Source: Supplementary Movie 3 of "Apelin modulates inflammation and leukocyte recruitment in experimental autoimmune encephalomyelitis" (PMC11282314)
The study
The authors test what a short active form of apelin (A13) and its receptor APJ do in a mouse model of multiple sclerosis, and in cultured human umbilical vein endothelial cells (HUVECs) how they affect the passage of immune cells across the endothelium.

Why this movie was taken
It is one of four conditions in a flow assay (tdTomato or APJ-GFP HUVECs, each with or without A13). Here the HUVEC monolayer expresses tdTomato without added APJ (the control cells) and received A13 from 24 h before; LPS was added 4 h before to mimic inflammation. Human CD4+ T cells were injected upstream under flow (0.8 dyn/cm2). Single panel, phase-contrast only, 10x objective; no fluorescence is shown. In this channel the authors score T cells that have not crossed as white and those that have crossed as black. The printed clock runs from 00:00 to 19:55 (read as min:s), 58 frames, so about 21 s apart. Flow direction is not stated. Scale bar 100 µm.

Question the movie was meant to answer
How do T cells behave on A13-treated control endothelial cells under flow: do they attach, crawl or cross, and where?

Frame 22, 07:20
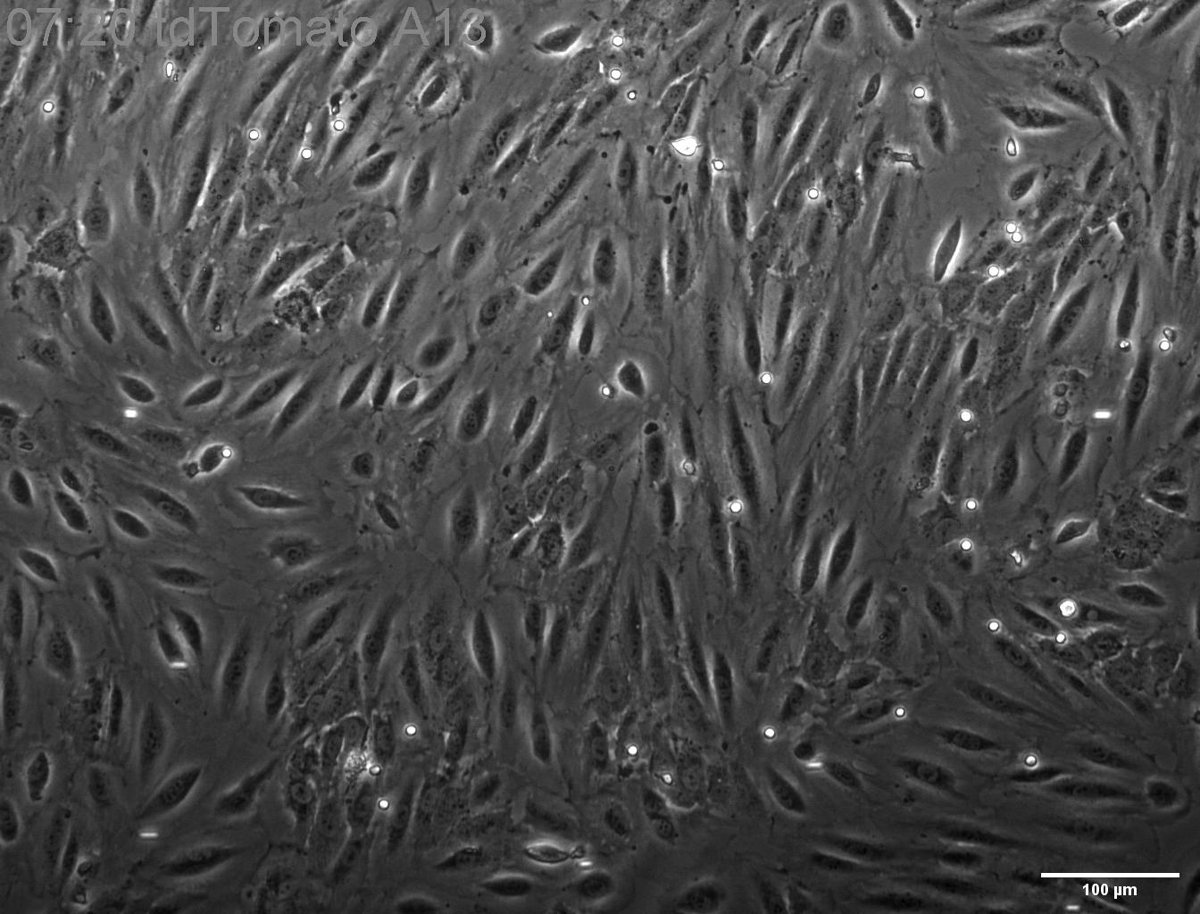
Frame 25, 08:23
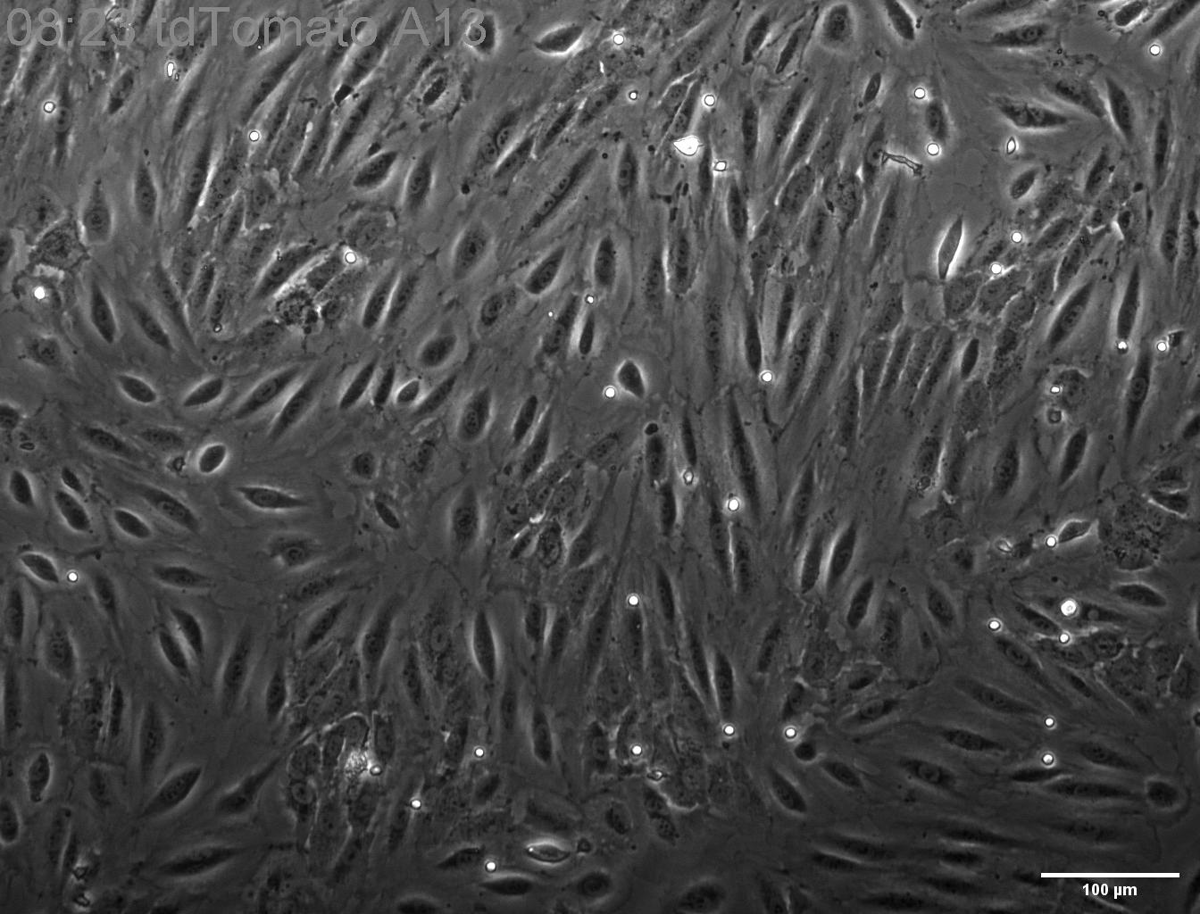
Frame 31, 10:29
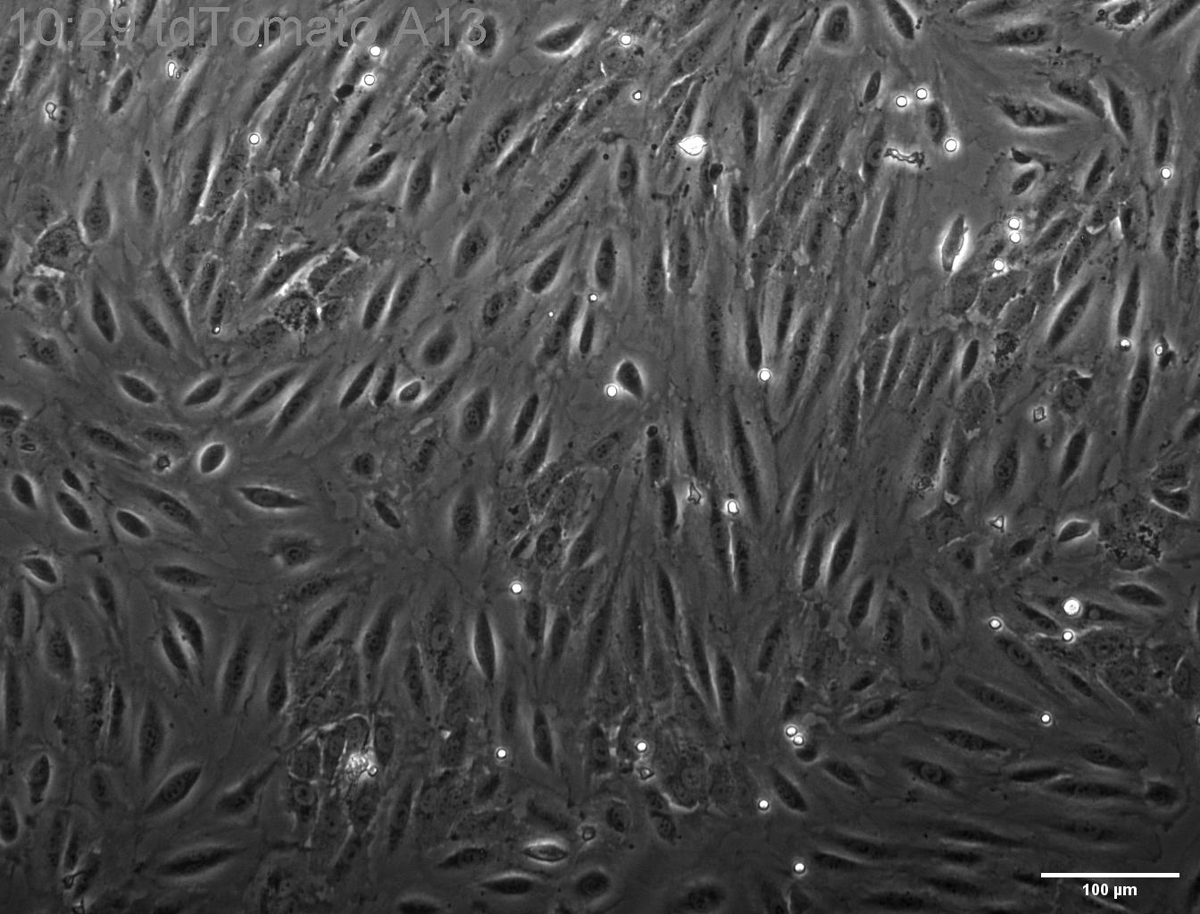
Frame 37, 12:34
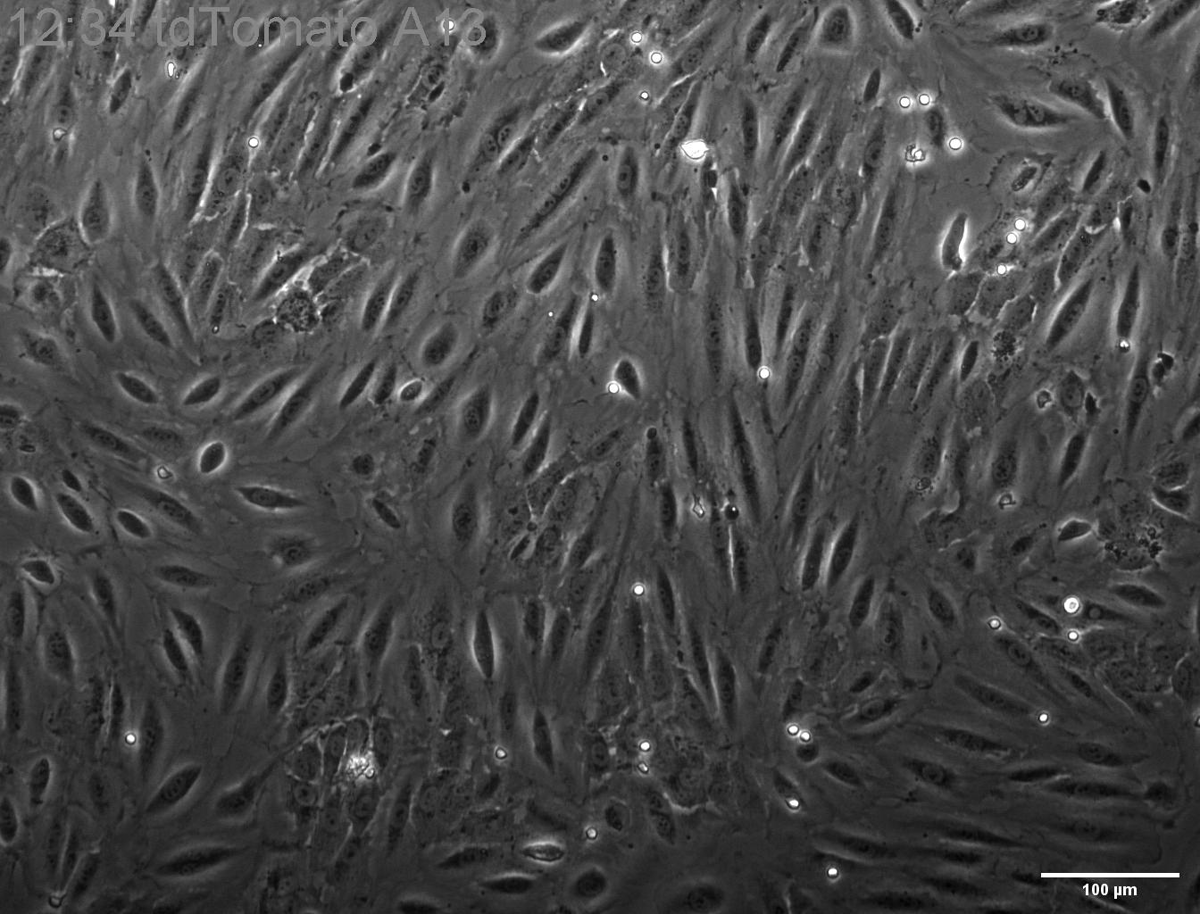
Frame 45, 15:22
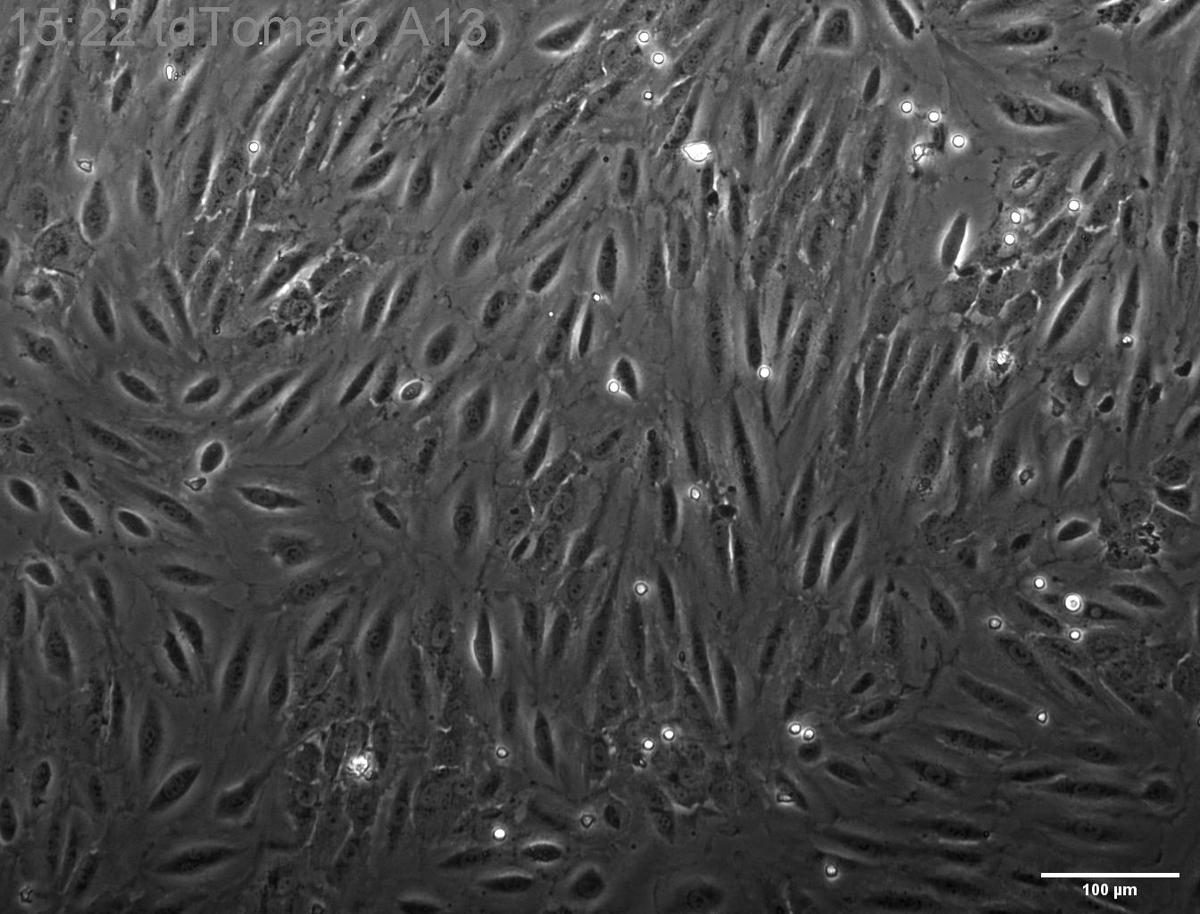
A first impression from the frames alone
Endothelial border changes minutes before T cells cross there. Frames: around 07:20-09:05 a smooth pale patch with a rounded outline appears at the spindle's base, where a plain border lay before. From about 09:26 the contacts of the neighbouring granular cells become increasingly bright-edged. T cells turn lastingly dark along this stretch only at 13:37-13:58. Inference: the endothelium may loosen, retract or push out a lamella here first, making a permissive site instead of being opened by the T cell. The patch could be a lamellipodium over a neighbour or a very thin micro-gap, so 'no lasting gaps' may not hold at this site. Known: LPS can weaken VE-cadherin junctions.

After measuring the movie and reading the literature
Endothelial gap opens and reseals near later crossings
One patch about 30 µm wide in the endothelial layer suddenly opened or thinned and was covered again within minutes, and two T cells later crossed near it but not through it, one of which was already at its crossing site before the patch formed.

The missing test first: whether such patches come before crossings more often than at other borders could not be settled. My matched-border attempt gave 2 of 8 crossing sites against 1.8 of 8 expected, so no enrichment, but the detector is badly contaminated by moving T cells.

What is seen is one event. Near the base of a bright spindle-shaped endothelial cell a small crescent appears at 06:59. Within one interval, 08:02-08:23, about 32 by 36 µm loses its texture and gains bright edges, and the spindle's base shifts. Texture falls from about 10 to 6 while a flat reference stays near 4; drift is under 2 px. The area does not become brighter on average. Ruffled sheets then enter from both sides and nearly meet by 10:29-11:52. The likeliest reading, untested, is that a strained overlap let go and neighbours resealed it. Phase contrast cannot tell a gap from a very thin sheet.

A neighbouring contact does brighten, at about the 95th percentile of the field, but gradually and from before the patch rather than from 09:26.

The step to 'the endothelium prepares the exit' is not supported. Neither of the two T cells crossed inside the patch. One of two, B, had been at its crossing point since 05:14, before the patch. The other, A, landed one frame after the snap and crossed at 13:58, about 12 µm from the patch's corner and 2-3 min after it was re-covered. By unblinded eye, 0 of 7 other crossing sites here show a comparable preceding patch.

Similar smooth patches exist in all three other movies, but by eye they are a minority of detector hits: about 2 of 12, 1 of 8, 1 of 8 and 5 of 8. Many are slow, and the abrupt snap was not shown to repeat. A granular cell nearby contracts and blebs and may contribute. What goes against my reading is A's timing and closeness, and brightening of the crossing border before B arrived.

I found nothing on this in the source paper's text, Fig. 5, Supplementary Fig. 17 or the supplement texts. The nearest opened paper, PMC8437435, already shows junction ruffles at neutrophil exit sites before adhesion; PMC6497229 and PMC12454053 cover spontaneous gaps and their closure by lamellipodia. What remains is one clear open-and-reseal event beside two crossings, with no causal order shown.

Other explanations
1. Endothelium prepares the exit site first (about 15%). For: order in time at A (1 of 2), 95th-percentile contact brightening, and a published precedent in neutrophils (PMC8437435). Against: B (1 of 2) preceded the patch; the brightened contact is beside, not at, the crossing points; the ridge signal at the crossing border did not rise just before crossing (68 at frame 32, 59 at frame 37), though T cell B's halo contaminates that number, and it had risen from 33 to 70 over frames 1-24 with B in the box from frame 16; it stood at 60 by frame 14, before B arrived, so early brightening there is possible.
2. Damage or retraction around a dying cell (about 12%, or as a contributor). A granular cell near (1005,365) contracts from about frames 26-28 and becomes bright and blebbed from frame 42. Its link to the patch is not tested.
3. T cells open the patch (about 3%). No T cell is in it at frames 21-25; A lands one frame after the snap and B is about 50 µm away.
4. Focus, drift or splice: not supported.

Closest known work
Nearest: PMC8437435 (opened), HUVEC under 0.8 dyn/cm2: junctional membrane ruffles are present at the diapedesis site before neutrophil adhesion, and junction dynamics are higher at exit sites. Same: protrusion before crossing. Differs: neutrophils, TNF-α, membrane label, and ruffles at the exit point itself, whereas here the patch is beside it.
PMC6497229 (opened): gaps open spontaneously in HUVEC monolayers, mainly at vertices, without transmigrating cells. Differs: VE-cadherin-GFP, on glass, no flow.
PMC12454053 (opened): in TNF-α-treated HUVEC, gaps trigger lamellipodia that close them and give neutrophils exit points. Differs: TNF-α, neutrophils.
PMC10503216 (opened): ICAM-2 and neutrophil hotspots.
PMC4320108 and PMC8121105: abstracts only.
Left as new: only the setting (human CD4+ T cells, LPS, A13) and one abrupt open-and-reseal event.

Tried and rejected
Checks failed and were redone. The texture detector of a check was dominated by T cells leaving. The decorrelation detector of a check did not find the target snap (likely hidden by the spindle halo; it found a later change there at frame 35), so it only pointed to patches checked by eye. The a check detector finds the target (rank 6 of 62, ratio 0.55, frame 27); its counts elsewhere (37, 65, 138) are not patch rates. A check tightened it and added the matched-border test; it still finds the target (rank 7 of 101) but is more contaminated, and crossing sites are partly masked by T cells, so its 2 of 8 against 1.8 expected is inconclusive. The second hit (713,169) was not checked by eye. A check's dark-cell tracker missed A and B, so no crossing statistics use it. One a check site (1020,551) is not a clear crossing and was dropped; one crossing at (1155,345) was added in a check but was seen only as part of the same panel. In a check the bright tracks sometimes jump to a halo or another cell.

